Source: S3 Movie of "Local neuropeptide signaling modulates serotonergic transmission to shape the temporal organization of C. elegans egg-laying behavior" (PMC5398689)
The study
The authors use genetics, drugs and optogenetics in adult C. elegans hermaphrodites to ask how neuropeptide signalling affects the egg-laying circuit and the timing of egg-laying. The HSNs are serotonergic motor neurons that synapse on the vulval muscles.

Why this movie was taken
It is the control example for the HSN photostimulation assay, later applied to neuropeptide mutants and overexpressors. The animal expresses channelrhodopsin-2 fused to YFP in the HSNs (Pegl-6a::ChR2::YFP); the listed control strain also carries lite-1 and lin-15 mutations. In the assay, animals are kept on retinal plates for about 18 h, moved singly to a bacterial plate without retinal, and exposed to blue light for 60 s under a dissecting microscope. One moving worm is seen in greyscale in a single panel; no fluorescence is being measured. White text marks when the light is on. Light intensity, playback speed, frame interval and scale are not stated for this movie.

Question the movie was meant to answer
Does the animal's egg-laying behaviour change when the HSNs are stimulated with light, and if so, when relative to light onset?

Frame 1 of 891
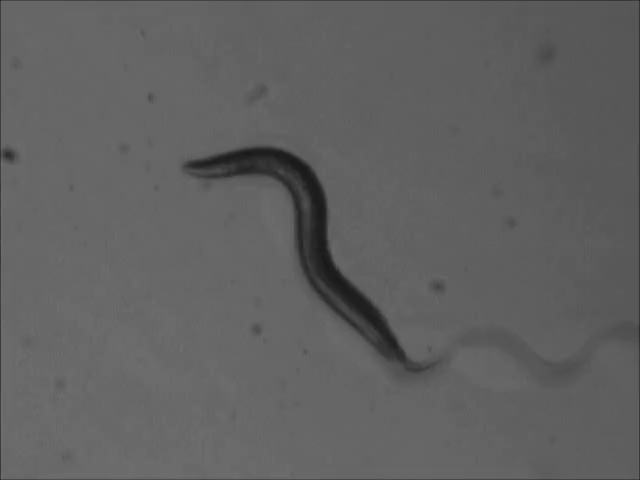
The egg-laying system in this adult hermaphrodite is a small motor circuit at mid-body. From other work, the uterus stores fertilised eggs, and the paired HSN neurons synapse on the vulval muscles, whose contraction opens the vulva and expels them. The HSNs release serotonin, along with other transmitters, making those muscles more excitable. Unstimulated worms are usually quiet for about 20 minutes, then lay several eggs in a burst lasting a minute or two.

The experiment bypasses the inputs that normally time this burst. Blue light should open channelrhodopsin-2 that has bound retinal, depolarising the HSNs directly. The lite-1 mutation reduces the worm's own avoidance of blue light, so a response is easier to attribute to the HSNs.

At present the worm is in its unstimulated state: no light-on text is shown. Its body-wall muscles are driving forward crawling, since alternating dorsal and ventral bends run along the body and the tail ends in a sinuous track pressed into the bacteria, with the tapered head leading. No egg is evident beside the body or along the visible track, so there is no sign of recent laying here. HSN activity and the vulval muscles cannot be seen directly, so expelled eggs will be the readout.

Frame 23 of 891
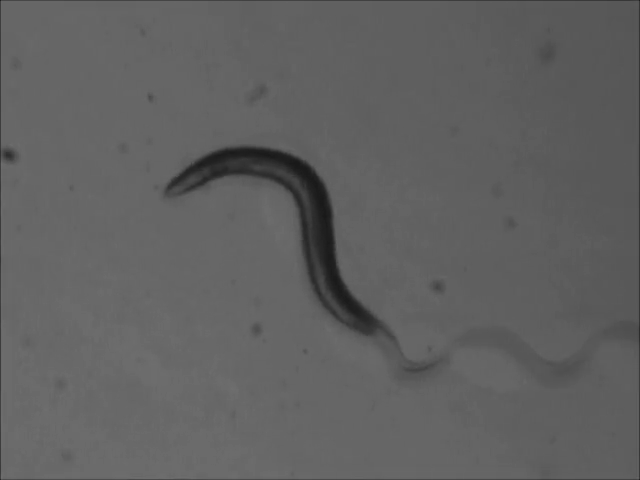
The worm is still in its unstimulated state, and its locomotor circuit is producing slow forward crawling. The head advances while flexing steadily toward the inside of the anterior bend, and the dark, gut-filled rear of the body draws forward out of the near end of the track. The two main body bends stay almost fixed on the plate as the body slides through them, so relative to the worm they travel tailward. In other work, this pattern comes from cholinergic motor neurons exciting body-wall muscle on one side while GABAergic neurons relax the other, with stretch feedback helping pass each bend backward.

The egg-laying circuit gives no visible output: no egg appears beside mid-body or in the ground just vacated, and no light-on text is shown. The HSNs and vulval muscles are probably in their usual quiet phase, though so short a stretch cannot establish that. It does provide a pre-light baseline, in which crawling alone is not accompanied by laying.

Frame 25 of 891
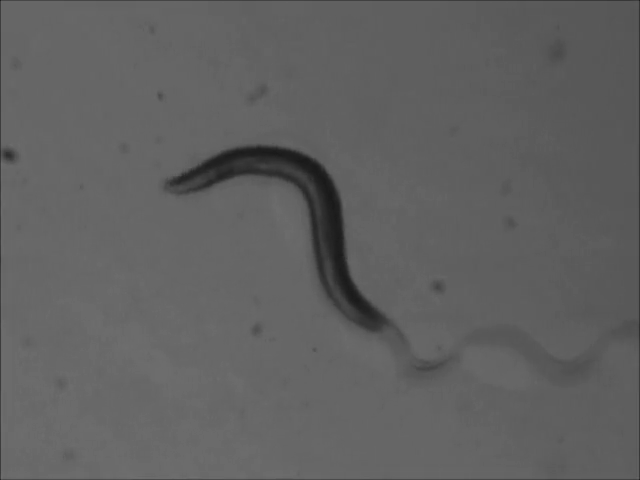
The worm is still crawling forward, and its head is probably starting the next half-cycle of bending. The plate itself has shifted slightly, carrying the track with it, so the rearward drift of the body bends is not a reversal. Against the track, the nose has pushed forward while the main bends have stayed nearly in place.

The anterior has also straightened: the nose points less steeply into the inside of the bend than before, so the inward flexion noted earlier is easing. The head and neck muscles on the inner side are probably relaxing as those on the opposite side take over. In other work, alternation of this kind starts each new body wave. The change is small, and whether it continues into a full opposite bend is not yet clear.

No egg has appeared beside the body or behind it, and no light-on text is shown, so the pre-stimulation baseline still holds without visible laying.

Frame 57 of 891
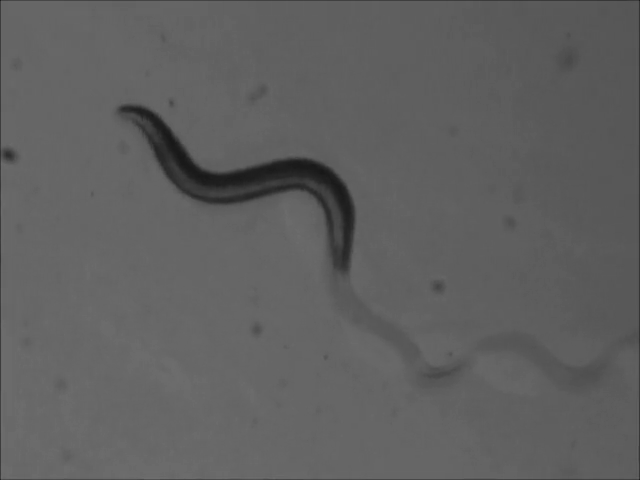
The worm's locomotor circuit has completed a head swing and is passing the new bend down the body, so forward crawling continues. The straightening noted at frame 25 did become a full opposite bend: the head curled quickly to the other side, then the neck and anterior body followed through the same curve as the worm advanced. By now the nose tip is hooking back the other way, starting the next half-cycle. Head and neck motor neurons probably alternate drive to opposing muscles, while the ventral cord motor neurons hand each bend to the muscles behind.

The posterior body has slid out of its rear bend, exposing a longer stretch of track that keeps the body's former curve. That newly vacated ground has no egg in it, and none appears beside mid-body. Without light-on text, this extends the unstimulated baseline: vigorous body bending is not accompanied by visible egg expulsion here.

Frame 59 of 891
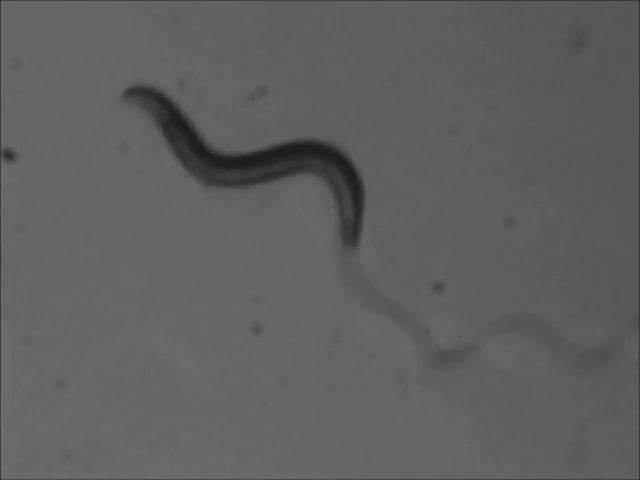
The worm continues crawling forward through the same bend pattern, with no visible change in egg-laying. The whole plate has been shifted, carrying track and animal together, so most of the apparent displacement is not locomotion. Measured against the track, the nose has advanced only slightly while keeping its hook, and the tail has drawn a little further out of its groove. The larger body bends stay nearly fixed on the plate. The head and neck muscles on the inside of that hook are therefore probably still shortened, holding the half-cycle that began at frame 57 rather than starting a new one.

The shift itself has triggered no obvious reversal or pause, although so short an interval could miss a delayed response to movement of the plate. No egg is evident beside the body or in the vacated track, and the light-on text is still absent, so this remains pre-stimulation baseline.

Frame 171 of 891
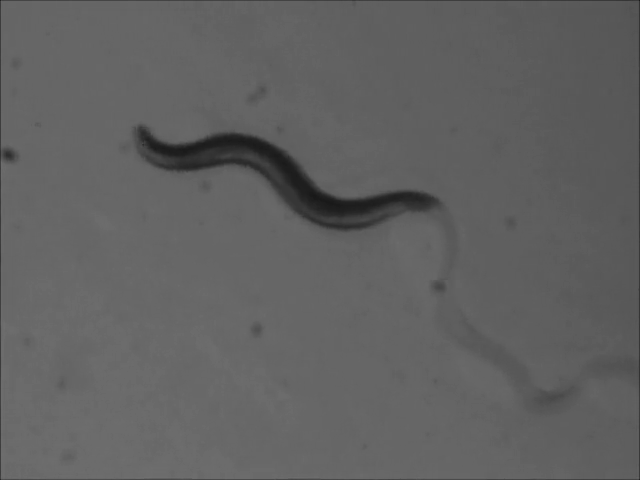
The locomotor circuit briefly puts the worm into reverse and then restarts forward crawling, while egg-laying remains silent. The worm first advances as its nose hook eases. It stops by about frame 81 and then backs slowly until about frame 117, by roughly a twentieth of its length against the plate: the tail sinks back into its groove while the main bends hold their place. The head keeps moving, straightening and then lifting toward the opposite side, so head and neck muscles evidently remain active while propulsion changes sign. Forward drive then returns, weakly at first and fully by about frame 145, with a fast, deep head bend and a counter-bend behind the nose as the tail slides out of its rear curve.

Such short reversals are common in worms on food, where forward and backward command neurons compete. This one may be spontaneous, or a delayed response to the plate being moved, which frame 59 could not exclude.

The dark spot now touching the track stays fixed while the plate moves, so it is not an egg. No egg or light-on text appears; a halt and reversal alone bring no visible laying.

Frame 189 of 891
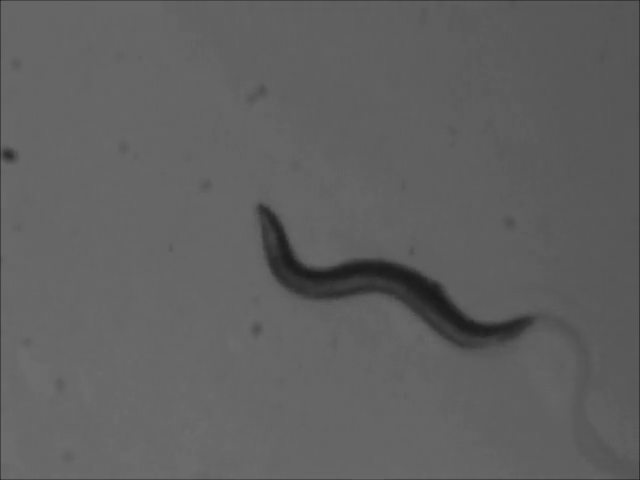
The locomotor circuit sustains the forward run that restarted after the reversal, and egg-laying is still silent. Most of the displacement is the plate being moved again. Measured against the track, the nose has pushed onward, the tail has slid further out of its rear curve, and the main bends have held their place. The neck has followed the head into its latest bend, deepening it, and the nose tip is now easing outward, probably as muscles on the opposite side begin the next half-cycle.

The plate movement brings no visible reversal or stop this time. That slightly favours a spontaneous origin for the earlier reversal, although a delayed response remains possible.

The small bump now on the edge of the posterior body is not an emerging egg: the body has been carried over the stationary dark spot noted earlier. Newly vacated ground is bare and no light-on text appears, so the baseline continues without visible laying.

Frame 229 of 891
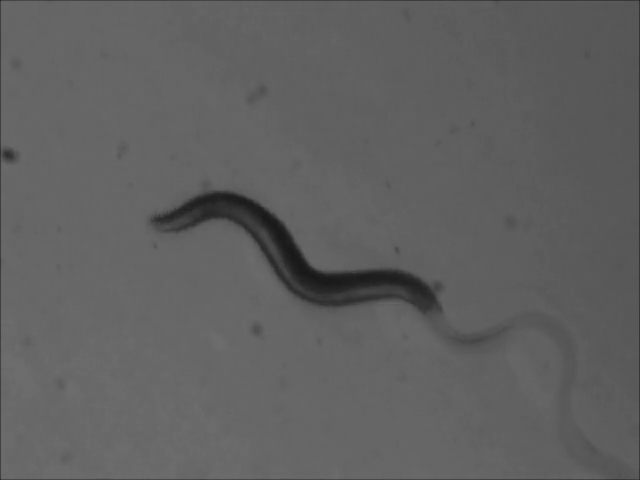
The locomotor circuit keeps the forward run going and passes a complete new bend from head to neck, with the egg-laying circuit still giving no visible output. The easing of the nose at frame 189 became a full swing to the opposite side. The head partly straightened and then flexed again as the neck followed, and the nose tip is now levelling out, possibly starting the next counter-bend. Small head movements like these are probably set by head and neck motor neurons, on top of the slower wave that propels the body.

The worm has advanced by roughly a third of its length without a pause. Its posterior has left the rear bend empty, so the translucent tail is hard to separate from the fresh track. The plate moved slightly early on without stopping the run.

The dark spot beside the posterior again stays put as the plate moves, so it is not an egg. No egg lies in the vacated ground and no light-on text appears, extending the unstimulated baseline.

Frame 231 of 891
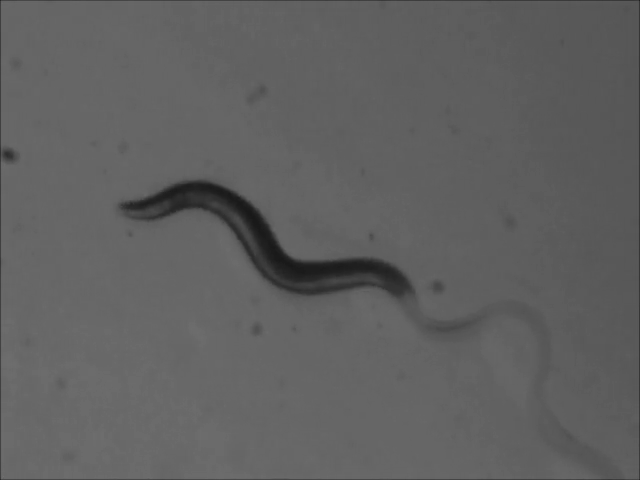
The worm's forward run continues with almost no change in posture, and egg-laying remains silent. Nearly all of the displacement is the plate being moved, since the track and the fine specks on the agar shift along with the animal. Measured against them, the nose has advanced only slightly and the gut-filled posterior has edged forward, while the main bends stay in place. The head has levelled a little further, weakly supporting the counter-bend suggested at frame 229. Muscles on the opposite side of the head are probably beginning to shorten, but the change is too small to call a completed swing.

The dark spot now standing clear behind the posterior could be mistaken for a freshly laid egg. It did not move with the plate, so the worm was simply carried away from it. No egg lies beside mid-body, and the light-on text is still absent. The HSNs therefore remain without their experimental stimulus, and this further plate movement triggers no immediate stop or visible laying.

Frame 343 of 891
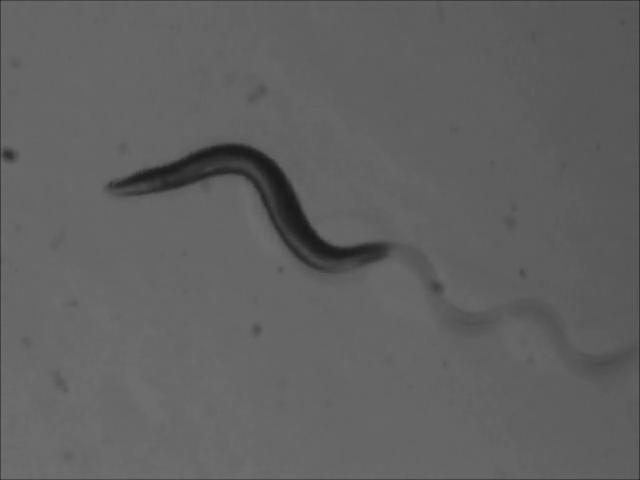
The worm's locomotor circuit runs through a full undulation cycle, hesitating once, while the egg-laying circuit stays silent. The levelling of the nose at frame 231 did become a counter-bend: the head lifted quickly and curled deeply, its tip reversed, and the neck followed into the opposite curve, restoring nearly the starting posture. Forward progress nearly stops for a few frames around frame 287, just as the head tip reverses its swing, and then recovers without clear backing. The anterior is now straightening again, so the next half-cycle is probably beginning. Each bend passed toward the tail as the worm advanced about three-fifths of its length, leaving another full wave of empty track. Alternating head drive, with each bend relayed to muscles behind, would account for this rhythm.

The small speck now near mid-body is not a new egg, since it lay ahead of the worm, near its nose, at frame 231. No egg lies in the vacated ground and no light-on text appears, so neither a whole cycle of body bending, which also deforms the mid-body, nor a brief hesitation is accompanied by visible laying.

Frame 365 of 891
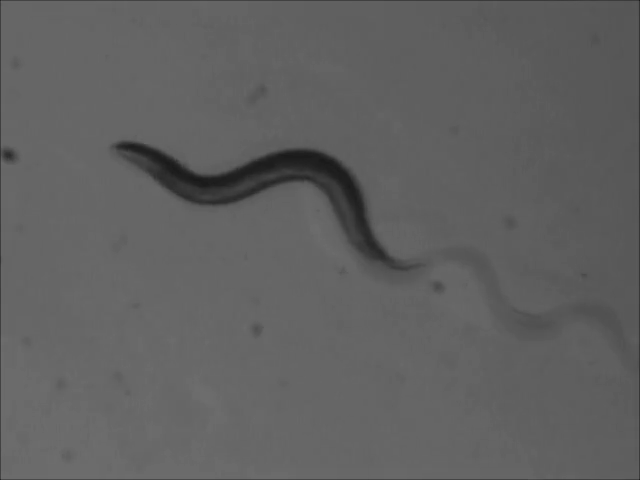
The locomotor circuit carries the anterior straightening seen at frame 343 into a full counter-bend, and egg-laying remains silent. The head swings across to the opposite side, the neck follows into a new trough behind it, and the nose tip is now levelling, probably because the opposing head muscles are starting the next half-cycle.

The worm keeps moving forward without a visible pause. Measured against the track and fine agar specks, the nose advances by at least a sixth of a body length, while the mid-body crest stays nearly fixed on the plate, so that bend is passing tailward along the animal. The posterior has slid through its last curve. The thin dark streak behind the gut-filled body could be the tapered tail or the edge of the groove it is leaving; the translucent tail tip is too faint to tell. A late shift of the plate does not visibly interrupt the run.

No egg lies beside mid-body or in the vacated track. With no light-on text, the HSNs still lack their experimental stimulus, and the pre-light baseline continues.

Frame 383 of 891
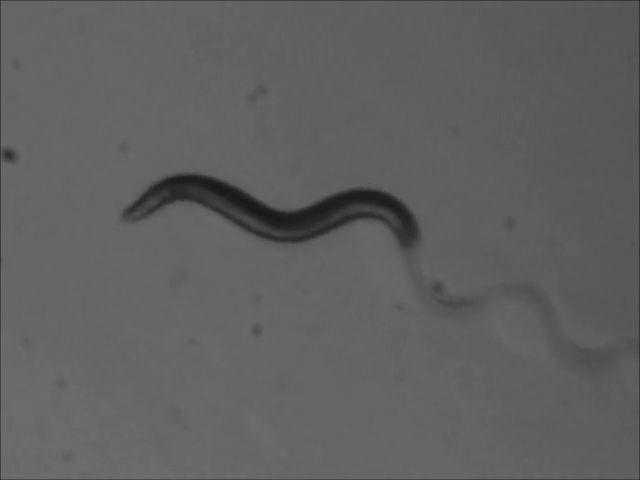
The locomotor circuit completes the half-cycle suggested at frame 365: the levelled nose keeps flexing steadily until the head angles to the opposite side, and the neck rises into a new crest behind it. Head and neck motor neurons have probably switched drive to the inner-side muscles. The worm meanwhile advances roughly a seventh of its length against the track without a visible reversal, although renewed plate movement hides much of this. The mid-body crest again stays put on the plate, so the bend passes tailward, and the gut-filled posterior shortens the last curve it occupies.

The thin dark streak seen behind the body at frame 365 is left behind with the track, so it was mostly groove edge, and the translucent tail tip stays hard to resolve.

No egg appears beside mid-body or in the vacated groove; the speck below the track was already there and moved with the plate. Without light-on text, the HSNs remain unstimulated and another half-cycle of bending passes without laying.

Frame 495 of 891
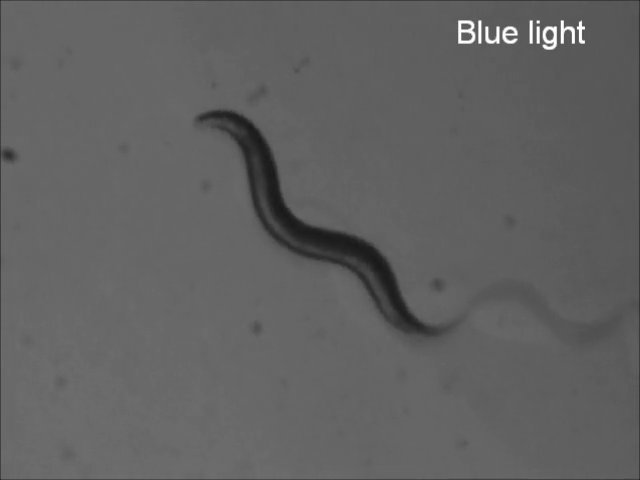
The HSNs now receive their stimulus: the light-on text appears between frames 449 and 451, but the vulval muscles have not yet visibly expelled an egg. ChR2 should be admitting cations and depolarising the HSNs, though neither HSN firing nor transmitter release can be seen. In other work, worms of this kind lay within seconds of HSN photostimulation rather than instantly, and only if supplied with retinal (PMC6363226), so muscle excitability may still be building. This short silence is not a failed response.

Before the light, a deep head bend steers the anterior onto a new heading and the neck follows, so this turn cannot be light-evoked. After onset the worm keeps crawling forward without a visible reversal, covering about a third of its length against the track as the head swings and hooks back. That fits an absence of strong light avoidance, as expected for lite-1. Its pace dips modestly around frame 481, less than in several dips before the light, so no light-evoked slowing is evident.

The newly visible speck beside the anterior lies away from the track and mid-body, so it is probably debris.

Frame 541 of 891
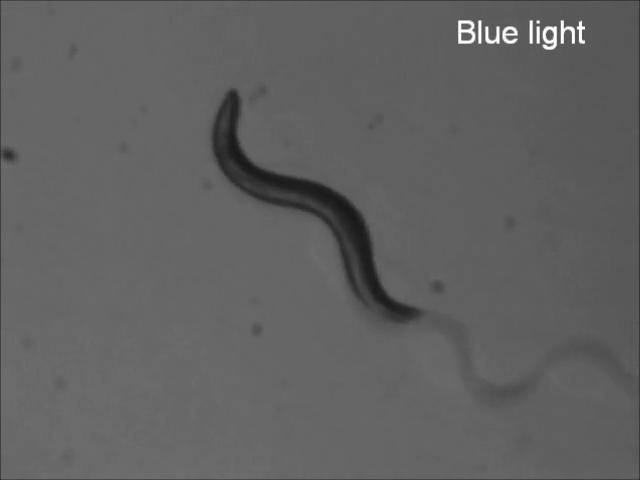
The HSNs remain under stimulation, but the egg-laying muscles still give no visible output: no egg appears beside mid-body or in the freshly vacated track. ChR2 current is probably depolarising the HSNs, and the vulval muscles may still be building up to the strong, coordinated contraction needed to open the vulva. The frames cannot tell this delay from weak HSN activation or a uterus with few eggs.

The locomotor circuit keeps running normally. The head straightens out of its hook, then swings quickly to the opposite side, and the neck follows into a new bend while older bends pass tailward. The worm advances nearly two-fifths of its length against the track, at a pace close to that of the last stretch before the light. In other work, HSN activation speeds forward movement around egg-laying (PMC10081309), but no such acceleration shows here. The continued forward run again fits weak light avoidance in lite-1. The new speck questioned at frame 495 moves with the plate, confirming agar debris.

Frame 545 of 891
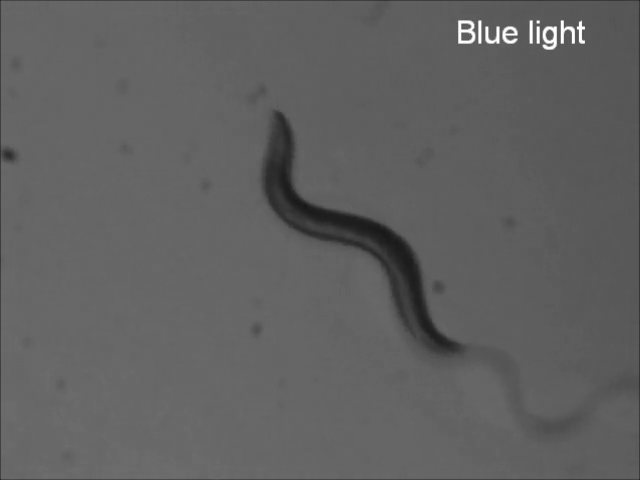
The egg-laying muscles still expel nothing visible under HSN stimulation, while the locomotor circuit starts another head half-cycle. The plate is carried sideways, taking worm and track with it. Measured against the track, the nose advances only slightly and the tail edges forward, with the main bends nearly fixed on the agar, so forward crawling continues. The inward head curl seen at frame 541 eases, and the nose tip begins to tilt the opposite way. Head muscles on that side are probably starting to shorten as their antagonists relax, as in the unlit cycles, so nothing here points to a light-evoked change in movement.

The dark spot now close to the posterior flank is not a laid egg: it was there before and stays put while the plate moves the body toward it. No egg appears beside mid-body or in the track. The interval is too short to separate slow build-up in the vulval muscles from weak HSN drive.

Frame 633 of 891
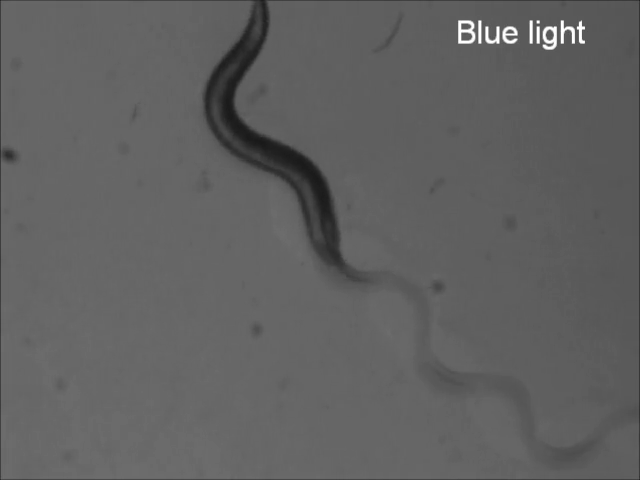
The vulval muscles have now expelled what is almost certainly the first egg, with the HSNs still under stimulation. Between frames 583 and 585, about 135 frames after the light-on text, a small, rounded body appears abruptly at mid-body, where the vulva lies, on the inner side of the bend, at a place that was bare just before. As the worm crawls on, it stays put on the agar while the body slides past and over it. This argues for a deposited egg rather than a brief vulval bulge, and marks that side as ventral. By frame 633 no egg stands clear of the rear body, so I cannot count the eggs.

Laying after a silent baseline and a delay under light fits HSN transmitters raising muscle excitability until a full contraction opens the vulva. It also weighs against failed HSN drive or an empty uterus, although a coincidental spontaneous event remains possible.

Forward crawling continues through a full head cycle without stopping, but its pace roughly halves just before the release, at about frames 573-585, and recovers by about 593. In other work, locomotion slows about a second before HSN-evoked egg release and recovers at once, probably through the VC neurons (PMC5142809); a similar dip occurred before light, so the link here is weak. The dark spot near the tail is the old stationary one, not an egg.

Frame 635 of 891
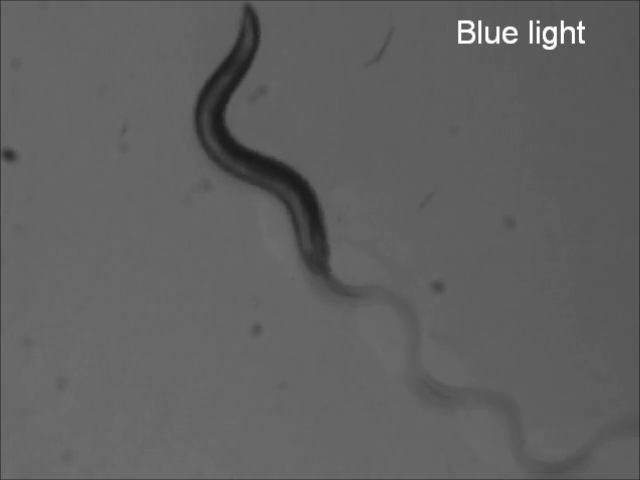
The HSNs remain under stimulation, but the vulval muscles produce no visible new expulsion in this very short interval. Nearly all the displacement is the plate being moved, with track and agar specks shifting alongside the animal. Against the track, the main bends hold their place and the gut-filled hind body edges forward, so crawling continues. The nose, cut off at frame 633, is back in view and tilts slightly away from the neck's bend, probably as head muscles on that side shorten for the next half-cycle.

No separate egg stands clear of the flank or in the exposed track, because the hind body is now lying over the place where the first egg was deposited. A slightly paler oval on the hind body sits at that place on the plate, so it is probably the egg seen against the worm; the blunt, pale region further back is the rear of the body itself. The dark spots that ignore the plate's motion are probably dust in the optics rather than agar debris, and still not eggs.

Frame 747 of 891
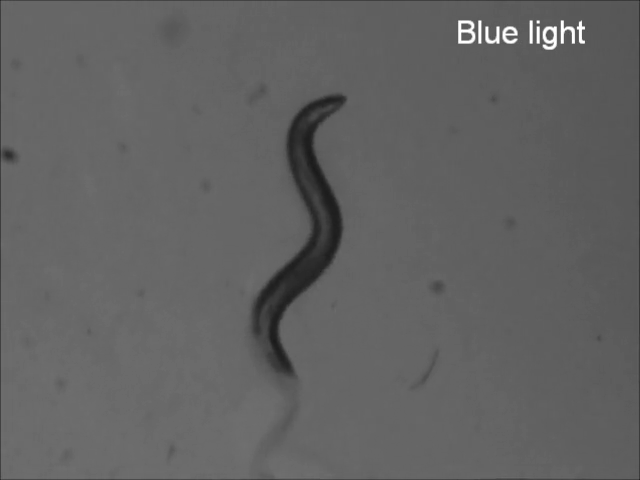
The vulval muscles did expel an egg while the HSNs were being stimulated, and the crawling worm now leaves it behind. A compact dark body emerges from beneath the tail by about frame 653, then lies exposed in the vacated groove at the very place on the plate where the bump appeared beside the vulva. It moves with the track as the plate is shifted, unlike the optical dust, until it leaves the field after about frame 721. This is a laid deposit rather than a bulge of the vulva. Its length is about a twentieth of the worm's, the size expected of a single egg, although a paler extension beside it leaves a second egg possible.

The groove between deposit and tail stays bare, so no further laying is evident although the light remains on. Vulval muscle excitability may have fallen back, or the uterus may still be moving eggs to the vulva; the frames cannot tell which.

The body-wall muscles meanwhile complete more than a full head-bend cycle and carry the worm forward without a visible reversal, so ongoing HSN stimulation does not disrupt crawling.

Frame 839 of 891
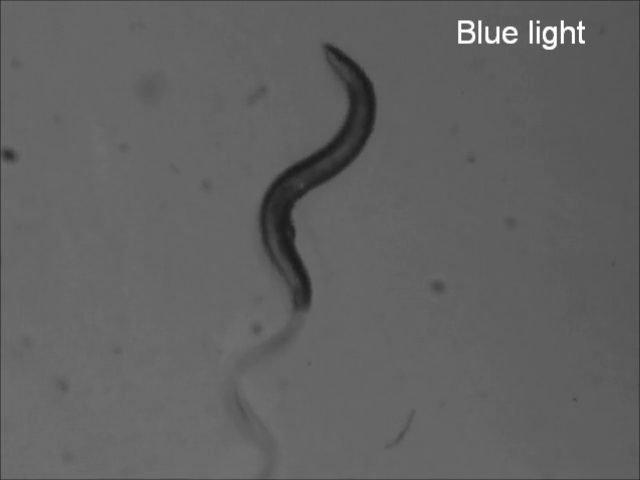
The vulval muscles have contracted again and expelled a second deposit, so the lull at frame 747 was temporary and the uterus was not empty. Between frames 781 and 783, about 198 frames after the first release, a rounded bump appears abruptly on the inner flank near mid-body, on the same side as the first egg. It then keeps its place on the agar while the worm slides forward past it, which identifies laid egg material rather than a protruding vulva. Partly covered by the body, it cannot be counted yet. Repeated release under sustained light fits HSN drive holding the muscles excitable, with discrete contractions and probably time for eggs to move up to the vulva setting the gaps.

Forward crawling is already slowing before the bump appears, but almost stops only afterwards, at about frames 791-815, then resumes with a fresh head bend. In other work, the VC neurons slow locomotion around egg release, with recovery immediately afterwards (PMC5142809); this halt outlasts the release, and the worm stopped and even backed before light without laying, so the link is uncertain.

The spot uncovered behind the tail ignores plate motion, so it is probably optical dust, not an egg.

